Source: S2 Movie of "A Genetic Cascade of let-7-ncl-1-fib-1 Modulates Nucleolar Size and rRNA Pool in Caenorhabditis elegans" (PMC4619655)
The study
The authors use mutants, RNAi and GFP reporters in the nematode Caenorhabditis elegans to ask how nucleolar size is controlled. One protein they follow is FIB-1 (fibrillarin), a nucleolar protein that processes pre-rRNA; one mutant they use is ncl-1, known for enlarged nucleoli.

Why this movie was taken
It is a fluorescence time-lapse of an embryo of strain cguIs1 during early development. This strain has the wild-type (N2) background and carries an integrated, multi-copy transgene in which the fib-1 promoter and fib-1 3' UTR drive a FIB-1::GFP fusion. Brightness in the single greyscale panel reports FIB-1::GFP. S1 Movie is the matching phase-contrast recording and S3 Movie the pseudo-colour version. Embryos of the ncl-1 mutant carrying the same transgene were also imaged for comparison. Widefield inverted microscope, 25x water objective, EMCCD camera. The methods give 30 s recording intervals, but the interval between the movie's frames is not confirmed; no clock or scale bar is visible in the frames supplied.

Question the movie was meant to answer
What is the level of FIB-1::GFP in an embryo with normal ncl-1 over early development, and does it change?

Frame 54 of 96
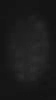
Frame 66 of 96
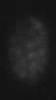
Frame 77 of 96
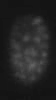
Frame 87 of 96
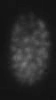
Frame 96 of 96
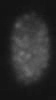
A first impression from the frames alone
Mid-body cells keep FIB-1::GFP concentrated through both dispersals. Seen: around frames 66-68, when almost all patches become haze, a compact spot remains near the middle of the body. At frame 96, when most of the embryo is again hazy, two adjacent spots remain in the same general region; three compact spots are seen there at frame 93. Established: C. elegans founder lineages divide on different schedules, and endoderm (E) cells lengthen their cycle when they move inward. Inference: the holdouts may be a small lineage that repeatedly lags its neighbours, with E descendants as one candidate, and one holdout becoming two would fit an intervening division. They cannot be tracked continuously, so the two events may involve unrelated cells, or cells that happen to be in focus.

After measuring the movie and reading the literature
A few nucleoli lag as neighbours dissolve
When most cells of one early worm embryo lose their bright nucleolar spots together, a few cells at the ends, side and middle still show theirs, which fits the known uneven timing of cell divisions; the middle is not clearly special and the film cannot say which lineage is involved.

The claim that one lagging lineage holds its nucleoli through both dispersals cannot be established here, and the counts do not favour it. Continuous tracking between events was tried and failed; lineage or 3D tests cannot be run on this film, and there is only one embryo.

What is seen is simpler. FIB-1::GFP spots melt into haze around frame 68, return, and are melting again when the film ends at frame 96. Texture halves at 68, recovers by 80, and falls at the end. Matching Fig. 2A by eye suggests about 35 minutes between the two (inference).

The mid-body spot of the first event is real: about 8 grey levels above its surroundings at frame 68, against at most 3 before nucleoli form. It links from frame 54 to 75 in both encodings. But it loses over half its contrast, its relative contrast is within dim-frame noise, and a second spot links just as long in both copies.

Counting all nucleoli, 2 of 3 in the middle and 3 or 4 of 12 elsewhere keep a residual spot in the first event. In the second, it is 1 of 6 or 2 of 8 in the middle and 4 of 12 or 4 of 15 elsewhere. The first event hints at a central excess, on three nuclei; the second shows none. Random starting points link in 8-18% of trials, so some links may be chance. Spots near the ends have higher relative contrast at frame 96 than the mid pair. The pair is conspicuous because it sits on the brightest part.

Of three mid spots at frame 93, one continues into the pair. The other member is barely present at 93 and strengthens, so it may be re-forming or coming into focus. The first spot's track ends at 76 or 81; one later spot traces to about 8 pixels from it at 76, the other not before 91. A division then is possible, as is no relation.

Division asynchrony suffices as an explanation, though mitosis was not observed here. DAO-5 becomes diffuse at mitosis (PMC3388055), FIB-1 condensates cycle by lineage in earlier embryos (PMC13419420), E daughters cycle in 40-42 minutes against 22-24 for MS daughters (PMC4152275), and E2 and E4 gain a G2 (PMC9641140). An E daughter is a fair candidate for the first spot, no more.

The paper's searched text discusses rising brightness only; Fig. 2A prints both hazy moments unremarked, and its ncl-1 row is too blurred to test repetition. The finding is expected and of modest interest.

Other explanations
(1) The first mid-body spot is an E daughter: about 25%, compatible with the best explanation. Tests needed: lineage marker or 3D tracking; cannot be run. For: central, linked for 21 frames (about 26 min by inferred clock), longer than the 22-24 min MS cycle; E2 cells gain a G2; a neighbouring spot (33,69) is also linked throughout, as a pair might be. Against: the neighbour dims to 0.12-0.15; other peaks also link for as long; widefield overlap can swap nuclei; C, D, MS cells not excluded; embryo axis not established.
(2) One lineage lags in both events and one spot becomes two: about 8%. Test: continuous track between events; run, and it failed. The first track is lost at 76 (S3) or 81 (S2); (21,53) traces back in S2 to (28,59) at 76, about 8 px from the first spot's S2 track at (33,52); (27,56) cannot be traced before 91. A division at 74-76 is not excluded. Mid-body retention in event two is only 1 of 6 or 2 of 8.
(3) Focus, thickness and haze as main cause of what looks like mid-body retention: about 20%. For: widefield; the middle is brightest. Against: local background removed, spot still 8 levels up.
(4) Codec artefact: about 5%. Against: spot moves and is in both encodings.
(5) (27,56) is an early re-former or comes into focus, not a holdout: about 40%, since it strengthens from 93 to 96.

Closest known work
Nearest: PMC13419420 (opened, passages; preprint): live, lineage-resolved FIB-1::eGFP rising and falling within each cycle, 2- to 8-cell stages. Same marker and kind of measurement; earlier stages. Left as new: only the anecdotal view of uneven dispersal at later stages in one widefield embryo.
PMC3388055 (opened, passages): fibrillarin/DAO-5 immunostaining; nucleoli from the 6- to 8-cell stage, DAO-5 diffuse in prophase and not reliably detected in mitotic cells from about 20 cells. Same dispersal; no timing of laggards seen in the passages.
PMC4152275 (opened, passages): Ea/Ep 40-42 min versus MS daughters 22-24 min; would explain an E lag; no nucleolar result seen.
PMC9641140 (opened, passages): G2 first introduced in E2 and E4; no nucleolar result seen.
PMC4501849 (abstract opening only, not opened): division asynchrony timing.

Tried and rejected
Mid-body privilege across both events: not supported by counts. Uniqueness of the unbroken mid track: rejected, a second spot does the same in both copies. Linking first spot to the last pair: tried in both directions, tracks break. Looser count of 8 of 15 linked at frame 68 replaced by 5 or 6 of 15 with a contrast floor. Stale codec block: rejected, spot drifts and is in S2 and S3. Noise: rejected on absolute height, not on relative contrast. Reading divisions or the anterior end from phase: too coarse. 30 s as movie interval: rejected, Fig. 2A panels match the 96 frames to 120 min.

